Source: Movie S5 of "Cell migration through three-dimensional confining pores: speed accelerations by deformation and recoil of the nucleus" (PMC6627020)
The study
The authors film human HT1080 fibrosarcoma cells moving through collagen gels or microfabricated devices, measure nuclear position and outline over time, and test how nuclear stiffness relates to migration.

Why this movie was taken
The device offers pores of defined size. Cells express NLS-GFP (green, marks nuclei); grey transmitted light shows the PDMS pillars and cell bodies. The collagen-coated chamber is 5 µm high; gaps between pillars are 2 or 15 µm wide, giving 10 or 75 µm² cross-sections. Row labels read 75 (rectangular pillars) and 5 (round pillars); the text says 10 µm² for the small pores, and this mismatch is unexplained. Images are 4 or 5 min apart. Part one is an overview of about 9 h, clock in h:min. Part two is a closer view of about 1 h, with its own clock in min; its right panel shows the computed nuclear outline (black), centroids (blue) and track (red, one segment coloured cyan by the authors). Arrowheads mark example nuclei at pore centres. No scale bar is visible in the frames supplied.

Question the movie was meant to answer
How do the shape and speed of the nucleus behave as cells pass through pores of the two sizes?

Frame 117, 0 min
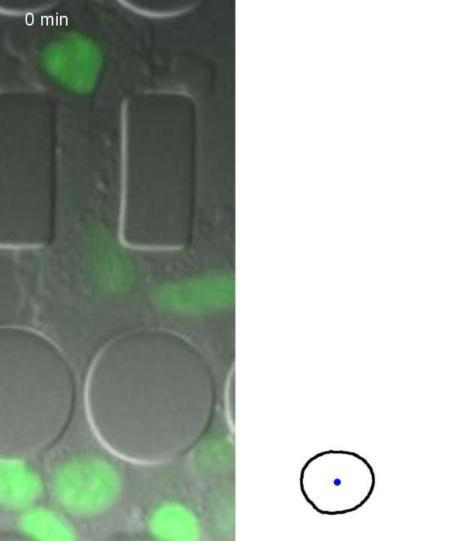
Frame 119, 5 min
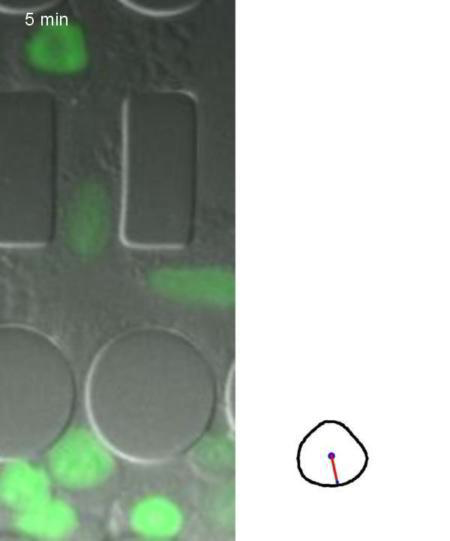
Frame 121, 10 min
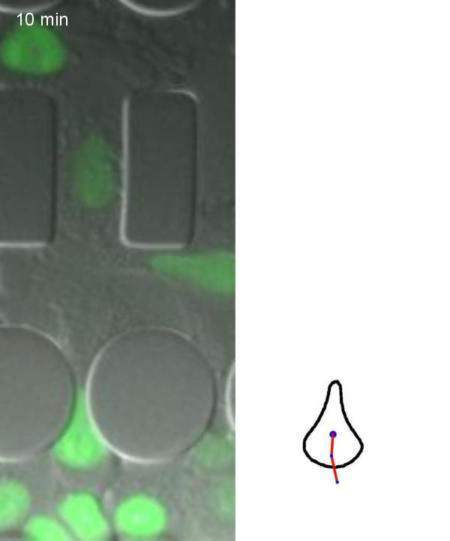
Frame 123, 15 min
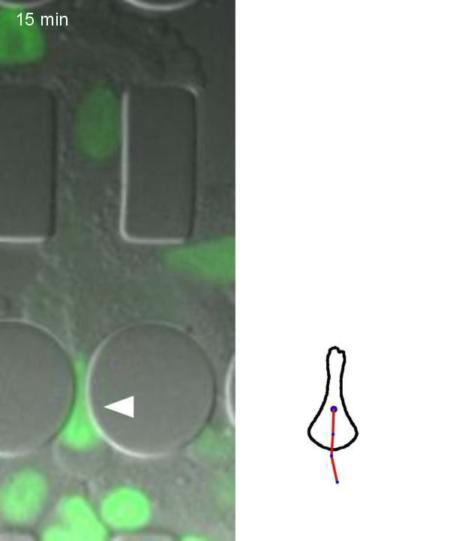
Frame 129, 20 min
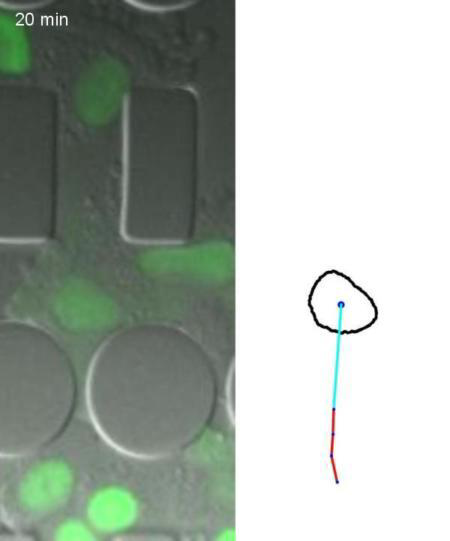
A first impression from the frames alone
Reporter haze appears ahead of the nucleus before the snap, so rupture may help trigger the fast passage. At 15 min the bulk is still outside, yet faint NLS-GFP absent at 10 min lies beyond the tip. The 23 µm jump comes in the next interval, with nuclear signal sharply reduced. In the overview, signal also spreads while nuclei are still held at about 00:35 and 02:05. If leakage comes first, escape of nuclear fluid could soften or shrink the nucleus and release it, making rupture a step in passage rather than only damage. The order rests on 5-min sampling and faint signal.

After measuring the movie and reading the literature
Nucleus leaks in pore before bulk passes
In the close-up, a nucleus begins leaking its green marker while most of it is still behind a narrow pore, but a second cell leaked and stayed stuck for about half an hour, so a leak alone did not free that nucleus, and the movie cannot show whether leaks ever help.

What could not be tested comes first. Five-minute sampling cannot order leak and motion within an interval, nothing here perturbs the nucleus, and my search for passage without a leak failed: the best candidate, at 06:25, was clipped before entry. Cause is open.

HT1080 cells carrying nuclear GFP crossed narrow gaps, and the first reader saw green haze ahead of a nucleus before it shot through. The haze is real. In the close-up it is near zero at 5 min, insecure at 10 and clear at 15, when the nuclear centroid is still below the pore centre and only the tip has come through. Nuclear signal falls from 213k to 167k to 105k at 10, 15 and 20 min, then climbs to 202k by 75 min as the haze fades.

Across the movie, haze precedes bulk passage in four of seven scorable crossings; three more are spoiled by neighbours. Two of the three negatives are dim cells and one was largely masked. The overview haze values of 3.3-3.6 exceed 95% of null boxes but not all; the high null values come from one gap with a faint patch.

One cell speaks against an immediate trigger. At the seventh gap haze fills the protrusion at 00:35 and nuclear signal drops by nearly half. The nucleus backs away, regains part of its signal, and is in the pore only at 01:05, with near-complete dispersal. There is no clipping and the pattern holds at three thresholds. Leakage alone did not free this nucleus. That is one cell, and the other three haze-first cells did pass within about one interval.

The best explanation is that squeezing opens the envelope and the same driving force soon carries the nucleus through (inferred, about 75%). Figure 4h cuts both ways: lamin A/C knockdown speeds pore negotiation but does not significantly change the speed peak. Softening might help entry; there is no sign that it makes the snap. Wide-pore controls were mixed, with signal drops in two overview tracks, so I do not claim that leakage is specific to small pores.

The paper shows this cell in figure 2e but plots only shape, position and speed. Spill and re-import in constrictions are established for this cell line, and rupture aiding entry through Ect2 and contractility has been proposed. What is left is one leak-retreat-pass sequence, worth faster imaging with a rupture marker but not a finding in itself.

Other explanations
1. Leak triggers or assists passage. For: 3 of 4 haze-first cells pass within about one interval; lamin A/C knockdown speeds pre-peak negotiation. Against: gap 6 (1 cell) leaked and stayed; the phase IV peak itself is n.s. after knockdown and is reduced by TSA in collagen. Main trigger 7%; contributing step perhaps 20% (overlaps the common-cause reading).
2. Haze from another cell. For: three overview crossings are contaminated; a dim neighbour sits near the close-up haze. Against: haze is continuous with the pore mouth, nuclear loss and haze gain are of similar size, and in gap 6 it fills the same cell's protrusion. 6%.
3. Display, codec, clipping or illumination. For: blocky chroma, brightness gradient, clipping of bright lower nuclei, wide-pore signal drops. Against: close-up and gap 6 have little or no clipping, and both recover. 4%.
4. Leak through stretched pores without membrane rupture: not separable without cGAS or a lamin marker.

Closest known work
Nearest opened: PMC5896979 (passages): NLS-GFP spills on rupture and is re-imported on repair in microfluidic constrictions, including HT-1080. Same: reporter, device type, cell line, behaviour. Left over here: a single cell that leaked, retreated and passed 30 min later.
PMC10802709 (passages): HT-1080 channel entry; rupture lets Ect2 out, and anillin and Ect2 raise contractility, described as positive feedback. Same: rupture as a possible aid to confined migration. Differs: signalling, not softening or fluid loss.
PMC8750110 (passages): review; nuclear stretch, calcium and myosin II speed escape; no rupture needed.
PMC4833568 Denais 2016: not available. PMC12583611: abstract only; text query returned nothing.

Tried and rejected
Outline transfer failed in most frames; segmentation used instead. Close-up did not match the overview (best r 0.62, inconsistent frames), so treated as a separate cell, not proven. Gap 2 at 06:25 as a no-leak passage: withdrawn, clipped. Wide-pore control: one track held signal (18.6 to 17.6, then 15.5-16.5 higher up, no haze); one fell 25.9 to 16.5 with ring haze 1.5-3.6, in a pore with another dispersed cell nearby and possible track switching; one fell 49 to 40 with ring haze 2.5; one was lost. The close-up nucleus rose 159k to 183k through its wide pore. Mixed, so no claim of small-pore specificity. Leak size versus jump length was not tested: too few usable events. The first reader's 23 um was not recalibrated; the paper's peak of about 5 um/min implies about 25 um.

